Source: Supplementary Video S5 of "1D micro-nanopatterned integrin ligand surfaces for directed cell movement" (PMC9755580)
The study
The authors make 10 µm wide adhesive stripes of gold nanoparticles carrying an RGD peptide that binds integrins, with particles 50, 80 or 100 nm apart and a non-adhesive PEG coating between them, and film single fibroblasts on them.

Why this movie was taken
To follow cell-substrate adhesions in living REF52 rat embryonic fibroblasts stably expressing YFP-paxillin, a focal adhesion protein (most likely the cyan signal). The magenta is not explained; it is probably a transmitted-light image. Three stacked panels show separate cells, probably 50, 80 and 100 nm from top to bottom, but the panels are unlabelled. The stripes appear to run horizontally. 60x oil objective; one image every 10 min for 3 h (19 frames; printed clock 00:00 to 03:00, h:min). Scale bar 50 µm.

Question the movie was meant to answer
How do paxillin adhesions, cell shape and cell position change over time on each stripe, and do the three panels differ?

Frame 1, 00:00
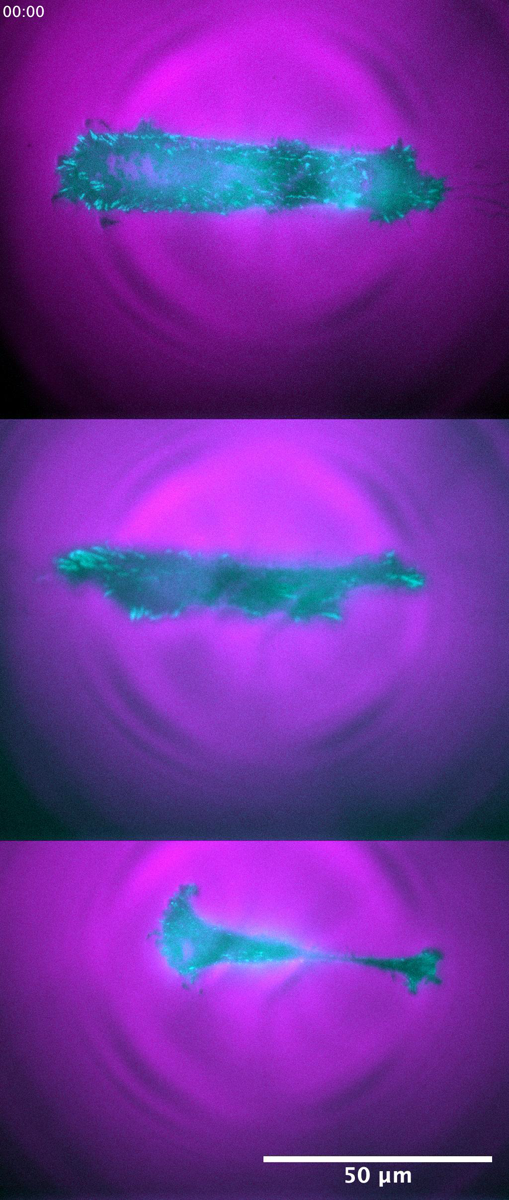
Each of these three fibroblasts grips its stripe through integrins, which bind RGD on the gold particles and recruit talin, paxillin and other adaptors that couple them to contractile actomyosin. In other work on RGD nanopatterns, adhesion and spreading drop sharply once ligands are more than about 58-60 nm apart [PMC2612657], probably because integrins can no longer cluster enough for adhesions to mature under that pull. The movie tests how this limit shapes grip and movement when the cell is confined to a line, with YFP-paxillin reporting adhesion assembly and loss. The unlabelled channel looks like interference reflection, in which dark areas are membrane lying close to the surface.

All three cells are already spread and elongated along the stripe axis. The top cell, about 85 µm long, is anchored almost all round: short paxillin streaks line both flanks and fan outward at its ends, with more beneath the body, so traction is probably shared among many sites. The middle cell, about 80 µm long, concentrates its strongest adhesions at its two tips and in patches along one flank. The bottom cell, about 65 µm long, has a broad, fan-like end joined by a thin neck to a small, still-attached foot, with only faint, small paxillin spots. That shape suggests a front and a trailing tail, but one frame cannot show direction. The differences fit the presumed spacing order, though with one cell each.

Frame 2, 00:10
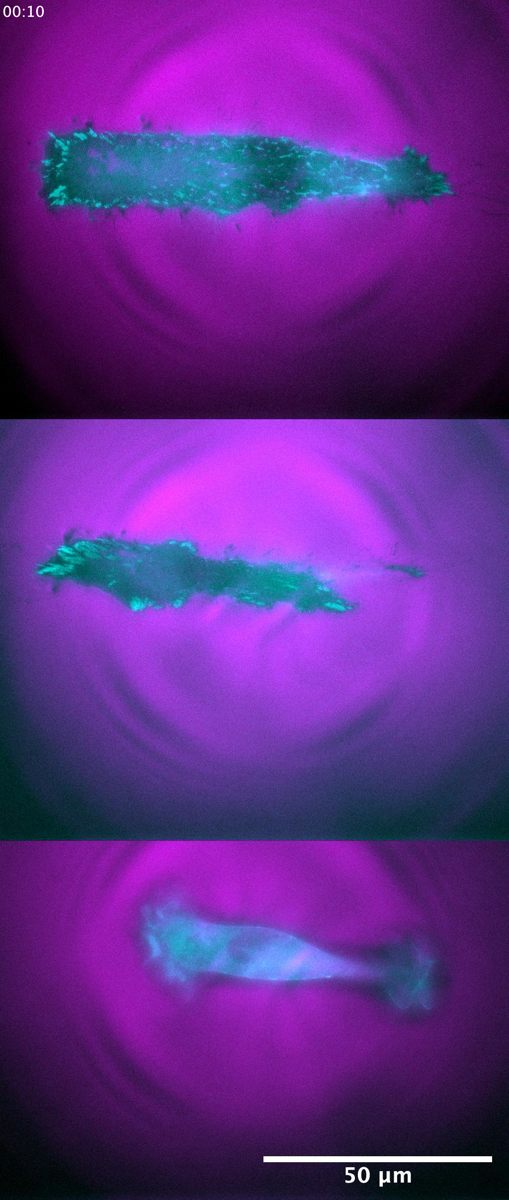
The middle cell has shown its polarity: its rear lost hold and was pulled in about 15 µm in ten minutes, while the opposite tip advanced only about 3 µm. That mismatch suggests tension had built up against the tail adhesions until they gave way, with actomyosin probably hauling the rear forward. A thin strand still leads to a paxillin-bearing scrap at the old tail site, so release was incomplete there. Paxillin streaks at the shortened rear show that it is gripping again, or still gripping, closer to the body.

The top cell advances about 2 µm in the same direction, its front now squared off and lined with paxillin streaks. Its rear narrows into a neck, but the foot holds, so the cell is stretching rather than retracting.

The bottom cell keeps both ends in place, more or less. Its focal plane has shifted upward, so the missing paxillin spots and wider neck cannot be read as adhesion loss or reshaping.

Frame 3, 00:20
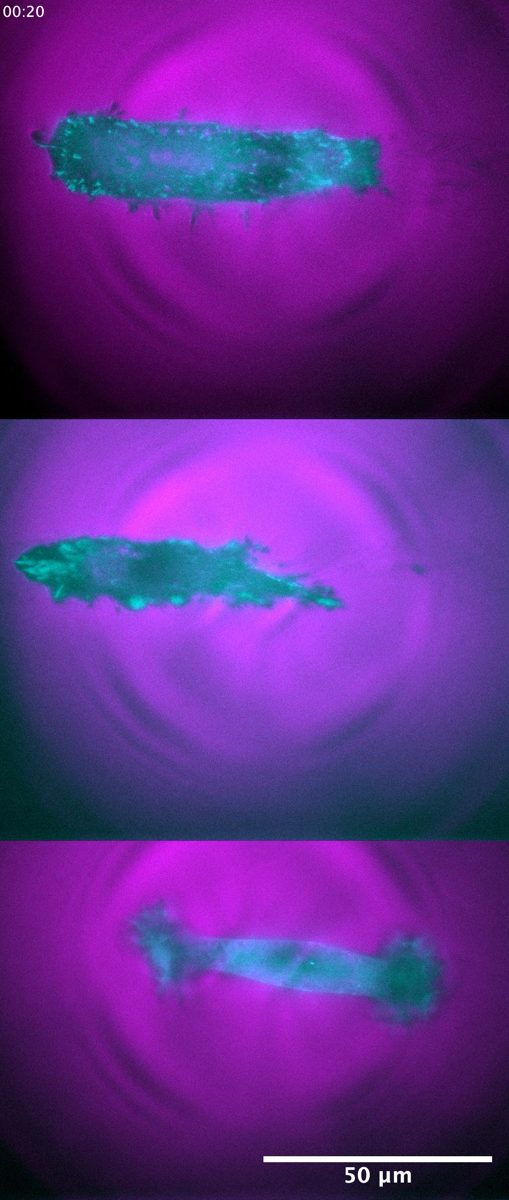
The top cell has now released its rear: the foot that held ten minutes ago came in about 25 µm, leaving faint strands, probably retraction fibres, on the vacated path. Adhesions and remnants show that the field itself was moved about 9 µm; measured against them, the front advances about 7 µm in the same ten minutes, more than in the previous interval, so losing the tail's restraint may have freed it. Paxillin at the front is now smaller spots along a rounded edge, suggesting adhesions there shrank as tension fell.

The middle cell protrudes without a release. Its front pushes about 5 µm into a point packed with strong paxillin streaks, while its rear follows only about 2 µm and thins into a paxillin-bearing tail. The old scrap remains, smaller and fainter.

The bottom cell shifts its bulk several micrometres toward the former small foot between nearly fixed ends, and the narrow neck now lies at the opposite end. Because both frames are similarly defocused, this reshaping looks real, weakening the suggestion that the fan was the front. Its adhesions remain unreadable.

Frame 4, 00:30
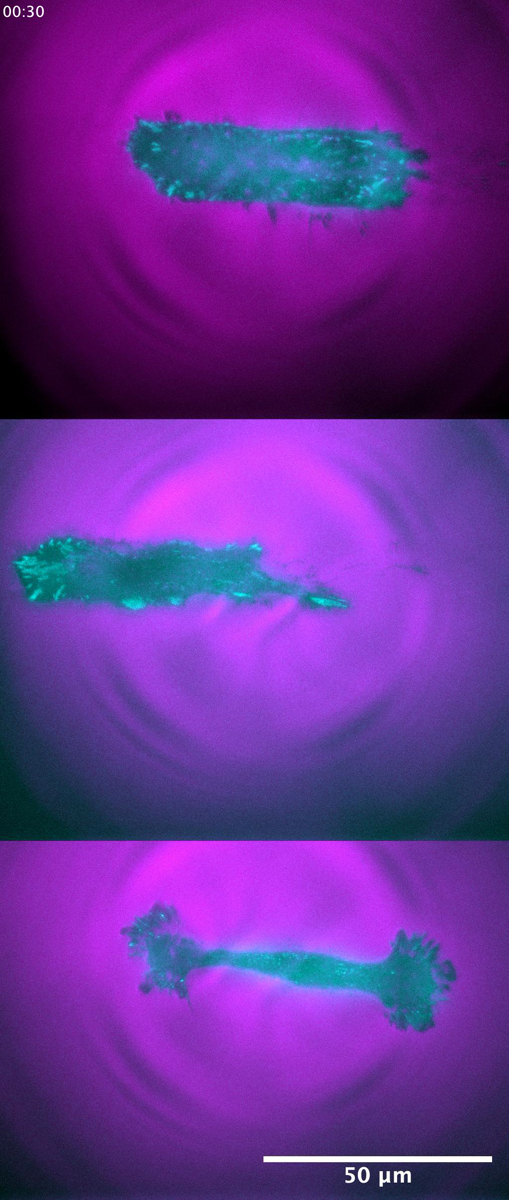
The bottom cell is pulling against itself: it holds a spread, lobed lamella at each end, with its body drawn into a slender bridge and neither end yielding. Two opposing fronts would explain why it goes nowhere. With focus back near the substrate, the fans show only scattered paxillin dots, not long streaks, as expected if widely spaced ligands limit adhesion maturation.

The middle cell's front has broadened from a point into a blunt edge packed with radiating paxillin streaks, without clear advance. Its tail stays anchored, and paxillin there forms brighter streaks along the cell axis, probably adhesions reinforced by tension; further forward travel likely awaits their release.

The top cell keeps travelling forward as its rear comes in again. Cell remnants lying on the surface beside it show that the field was moved about 26 µm; relative to them its front gains about 9 µm while its rear follows by 15-20 µm, leaving short prongs and strands behind. It shortens from about 72 to 62 µm without reversing, and its front, now rounded on one side, carries fewer paxillin streaks. Fast advance while the rear is letting go suggests that tail grip had been holding the whole cell back.

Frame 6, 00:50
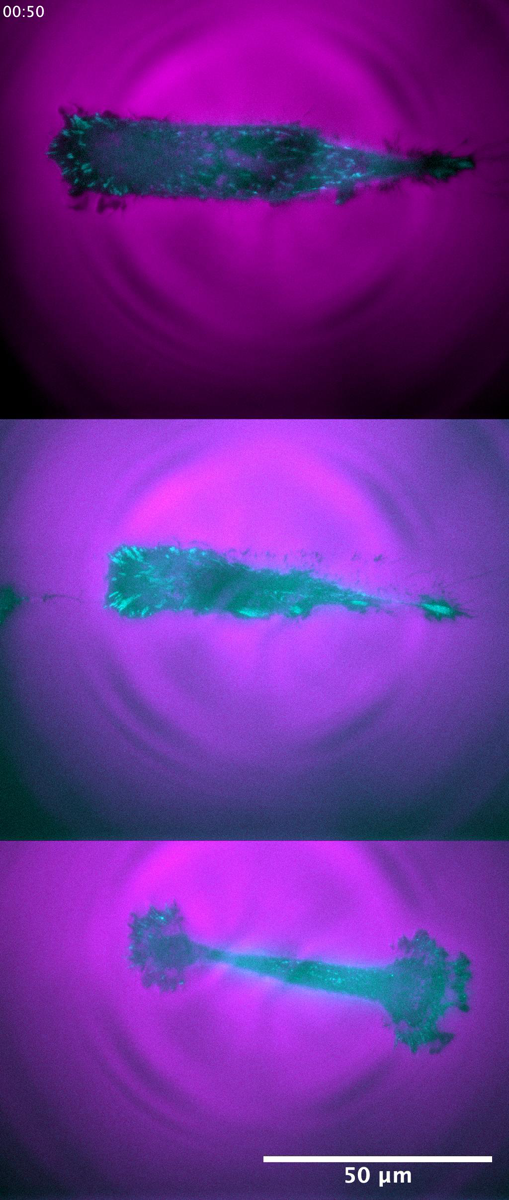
The top cell now spreads at both ends, lengthening from about 65 to 94 µm. Measured against material left on the stripe, its front advances about 8 µm over twenty minutes, while its rear re-extends about 15 µm over the path it had just vacated and then about 6 µm more as a narrowing tip. Radial paxillin streaks fill the new front, probably adhesions formed as actin polymerisation pushes the edge out, while axial streaks line the tapering rear where tension concentrates. The re-extended foot lies close to the surface but carries little strong paxillin, so the rear can spread again after a release rather than only being dragged, perhaps as a weak second protrusion.

The middle cell jumps about 27 µm rearward with its tail and flank adhesions together, which indicates stage recentring; relative to that tail its front gained about 6 µm, mostly in the first ten minutes. One rear corner has since let go, but the tail's bright adhesion holds. A thin process ahead probably belongs to another cell.

The bottom cell remains two-ended. One fan widens to about 27 µm, beyond the nominal stripe, so its lobes may be probing PEG; the opposite fan compacts and its neck thins. Paxillin stays punctate, perhaps too weakly clustered to favour one end.

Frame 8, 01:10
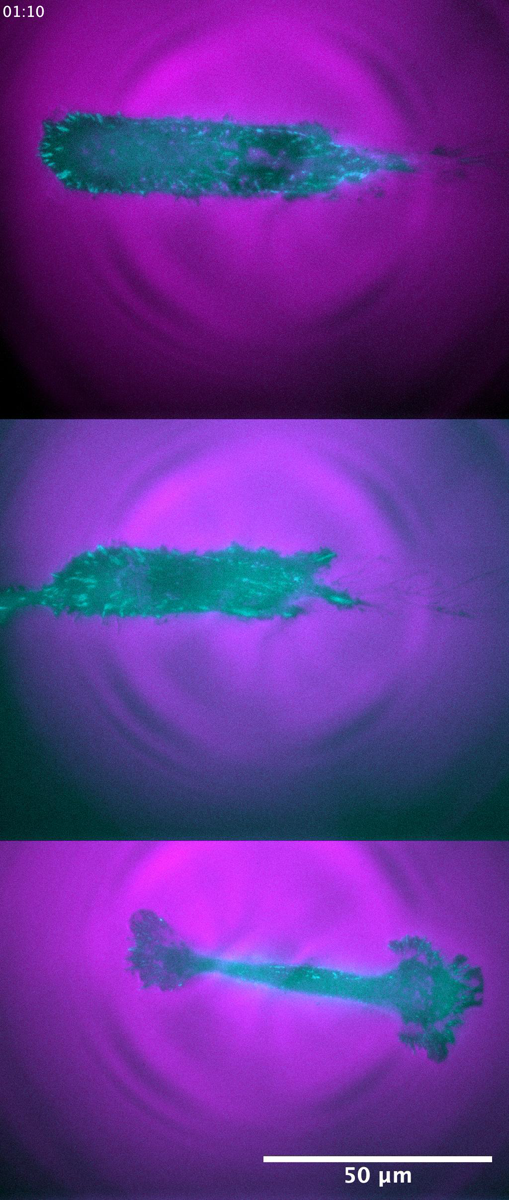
The top cell keeps cycling between stretch and release. Its tail foot first broadens while its tip comes in about 2 µm, then lets go, and the rear comes in about 16 µm within ten minutes, leaving strands behind. Relative to the stripe the front gains about 5 µm before the release and about 2 µm during it, its edge now rounded and lined with short paxillin streaks.

The middle cell releases first: its tail recoils about 20 µm while remnants stay on the old site, and its front advances about 6 µm. The rear then holds, and one corner re-extends around a paxillin streak. A bright flank adhesion hardly moves while the rear travels past, so this grip outlasts the tail's. The paxillin-bearing neighbour advances about 9 µm in the first ten minutes; the main cell's front then closes the remaining gap with a pointed extension of about 7 µm, and the two fronts meet. In other fibroblasts such contact can provoke retraction, but none is visible yet.

The bottom cell stays deadlocked at about 78 µm. Its larger fan gains roughly 2 µm, then splits into lobes, while the opposite fan narrows and smooths, perhaps weakening as a competing front. Its paxillin remains fine dots and short radial lines, with rows of brighter spots in the body.

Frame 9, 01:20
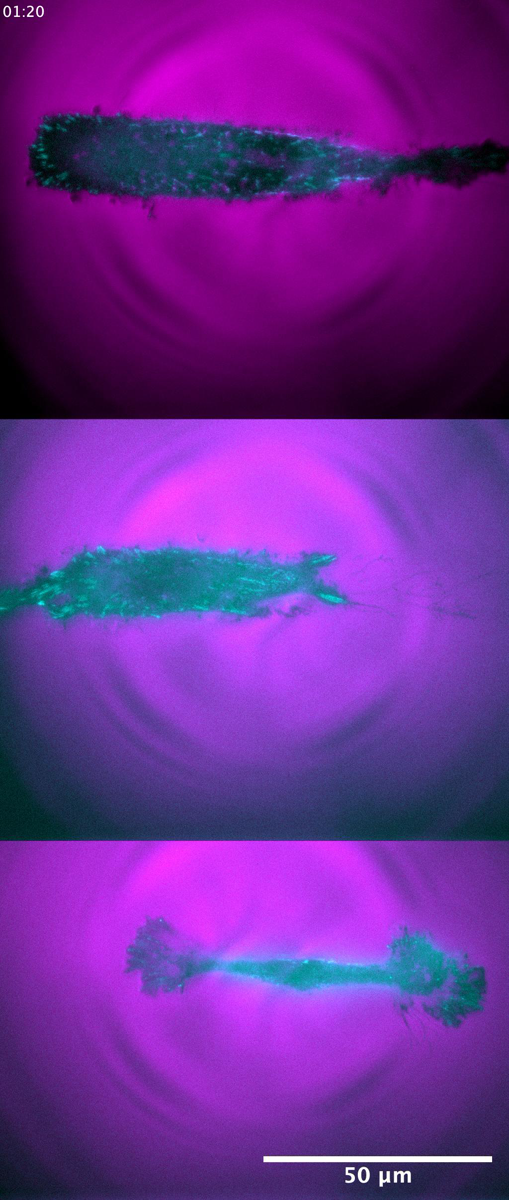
The top cell's body now tapers gradually toward its rear, with paxillin streaks aligned along both flanks of the taper, as expected where tension concentrates, while its front gains about 3 µm. Behind the tail, a close-lying extension at least 20 µm long covers the old strands and carries only faint paxillin. It is most simply the cell's rear spreading back along its own track, as it did after the earlier release; a following neighbour touching the tail remains possible, since the extension runs out of view.

The middle cell keeps both rear corners in place. The edge between them curves further inward and their paxillin streaks look larger and brighter, suggesting contractile pull is reinforcing these two grips. Its front still meets the neighbour without retracting.

The bottom cell stays about 78 µm long while its fans remodel: the larger withdraws a side lobe by about 7 µm, leaving thin strands, and the opposite fan becomes lobed again. That weakens my suggestion that the smaller fan was losing; the tug-of-war continues, with discrete paxillin limited to fine radial lines and dots in the fans and brighter spots in the body.

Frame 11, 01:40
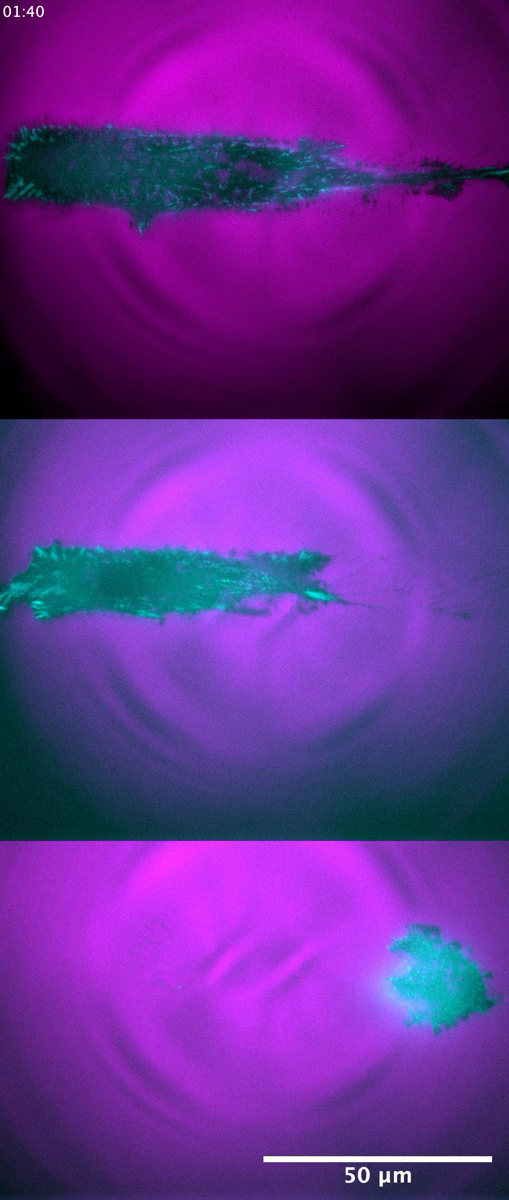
The bottom cell's tug-of-war has ended, and its smaller fan lost. That fan first thins into separate strands while the body shifts about 7 µm toward the larger fan; by the next image the whole arm has come in about 55 µm, leaving only faint, dotted remnants. The cell shrinks from about 78 to 23 µm, but its holding edge gains only 2-4 µm, so contraction after grip failure, not forward growth, moved it. My reservation at 01:20 about that fan weakening was premature. Its brighter paxillin signal probably reflects a thicker, bunched body, not stronger adhesion.

The middle cell's rear corners prove unequal: one retracts about 13 µm, then re-extends without its bright streak, while the other's streak persists, sliding forward about 2-3 µm. Its front shoulder broadens, with strong radial streaks, despite neighbour contact.

The top cell's front advances about 3-4 µm, its streaks lengthening, and a new pointed protrusion with paxillin dots at its tip anchors one flank. The trailing extension narrows to a strand with axial paxillin, suggesting a tensed tail, though a neighbour remains possible.

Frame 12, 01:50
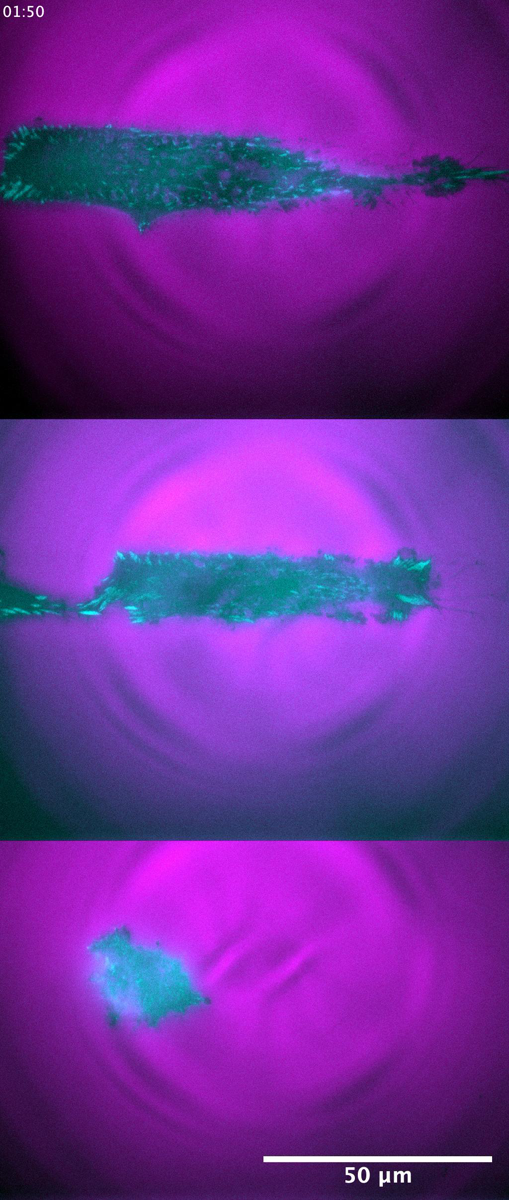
The bottom cell stays compact and low in tension after its collapse. It is about 27 µm long, against 23 µm before, with a lobed edge on the side where its arm collapsed and a short point at the end that had held. Its 65 µm displacement in ten minutes leaves no trail and comes without elongation, so the stage was probably recentred; no migration can be claimed. Its paxillin remains diffuse and finely dotted, with no sign that it is building a new front.

The middle cell, recentred by about 21 µm as its unmoved adhesion streaks show, advances and re-grips at its rear. Relative to those streaks its front shoulder gains about 3 µm and its rear edge about 1-2 µm backward. The corner that had re-extended without its streak now carries bright paxillin, and a smaller cluster appears at the opposite rear corner, so tension is probably shared by several grips again. The front still touches its neighbour through a narrow process, without clear retraction.

The top cell's flank protrusion stays put while its rear body tapers more steeply into a thinner neck. Behind it, the trailing extension swells into a lobed patch about 12 µm long, either a respreading tail foot or a neighbour's edge. Its front now reaches the image edge, so advance cannot be judged.

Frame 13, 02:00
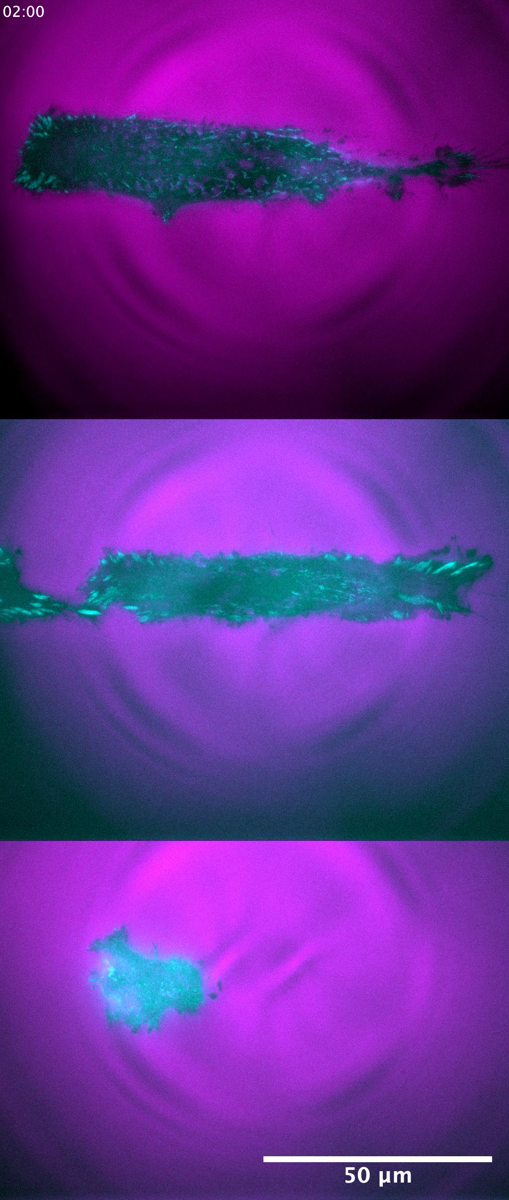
The middle cell is spreading from both ends. Its rear pushes back about 12 µm into two prongs, each carrying bright paxillin streaks, while its front gains about 4 µm along the neighbour. The neighbour's streaks hold position, so these movements are real. A rear that was only gripping is now probably protruding, with new adhesions forming as actin pushes it out. Contact may be prompting a second front, but the original front has not withdrawn.

The top cell, shifted as a whole by stage movement, shows little or no frontal advance. Its neck continues into the lobed patch, whose far side comes in about 2 µm. The axial paxillin there gives way to fine strands like retraction fibres, which favours a tail foot losing grip over a neighbour.

The bottom cell remains compact. The end that had held trades its point for a blunt edge, leaving tiny remnants outside, while opposite lobes extend slightly. This is local probing without a clear front; its paxillin is still mostly finely dotted, with one brighter cluster on the side where the arm collapsed.

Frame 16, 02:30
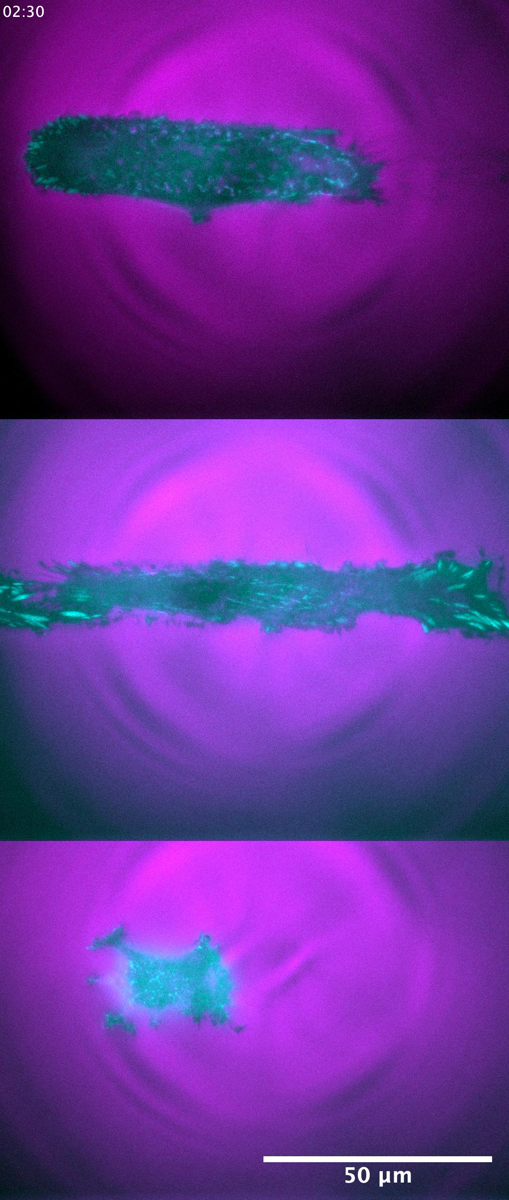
The middle cell is probably repolarising away from its neighbour. Its original front first holds, then loses most of its radial paxillin streaks as the front half narrows, leaving small remnants along its flank. Its former rear broadens into a fan packed with large paxillin streaks and, measured against fixed adhesions, advances at least 12 µm before reaching the image edge. Such a switch would suit contact inhibition of locomotion: neural crest cells colliding on lines collapse the touching front and protrude from the former rear [PMC3773336]. Those cells switch immediately after contact, however, whereas here the fronts have touched since 01:10 and now adjoin without a visible boundary or gap.

The top cell releases again: its tail foot comes in about 27 µm over twenty minutes and merges with the body, leaving faint strands. That rules out the neighbour I had kept possible. Measured from the flank protrusion, its front gains about 5 µm, ending rounded with smaller paxillin spots.

The bottom cell is no longer just probing. Its once-holding end advances about 7 µm and broadens, while its body withdraws from the opposite side between two arms whose tips stay put. A new front is emerging, yet paxillin brightens into small clumps in the body and behind, not into streaks along that front.

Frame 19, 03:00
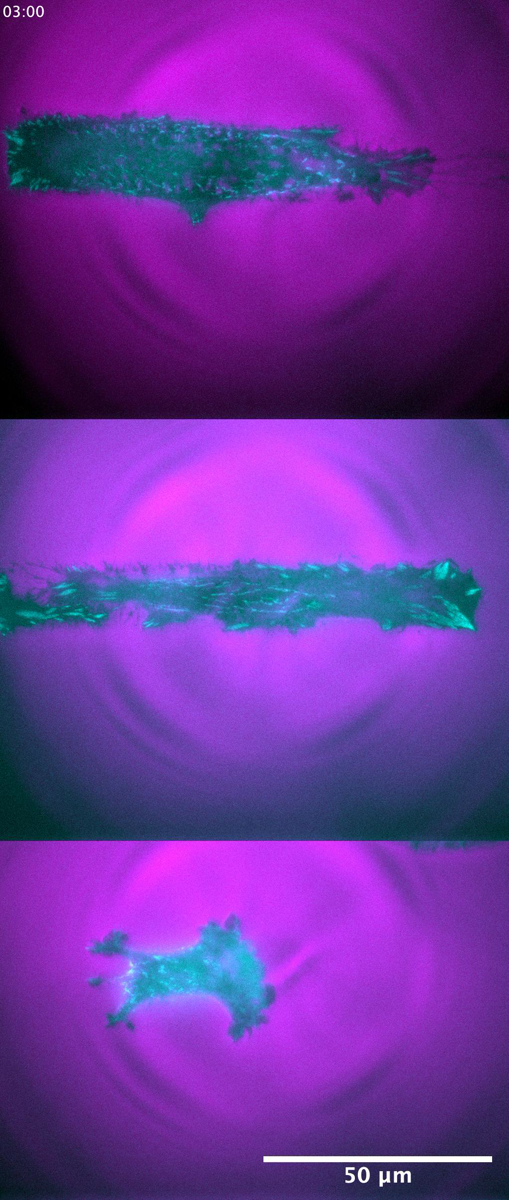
The middle cell's repolarisation is only partly borne out: its original front collapses within ten minutes to a thin process, leaving retraction fibres, then re-spreads about 10 µm with new axial paxillin streaks. Collapse after contact suits contact inhibition, but the rapid return argues against lasting repulsion. Allowing for stage recentring of about 9 µm, a prong of the neighbour advances about 10 µm alongside. The opposite end carries large corner adhesions but gains only about 1 µm in the last ten minutes, perhaps because strong grips restrain it.

The top cell resumes stretching: its front gains about 4 µm, squaring off with longer streaks, while its tail extends, partly withdraws, then re-extends, netting about 11 µm over its old strands.

The bottom cell now looks polarised. Its new front advances steadily, about 7 µm, into a 27 µm-wide fan while its rear arms hold, stretching and waisting the body. Paxillin gathers into bright clumps in the body and short branched strands along the rear margin, while the new front shows only faint dots, so directed protrusion evidently does not require long streaks at the leading edge. One cell per panel cannot establish a spacing effect.

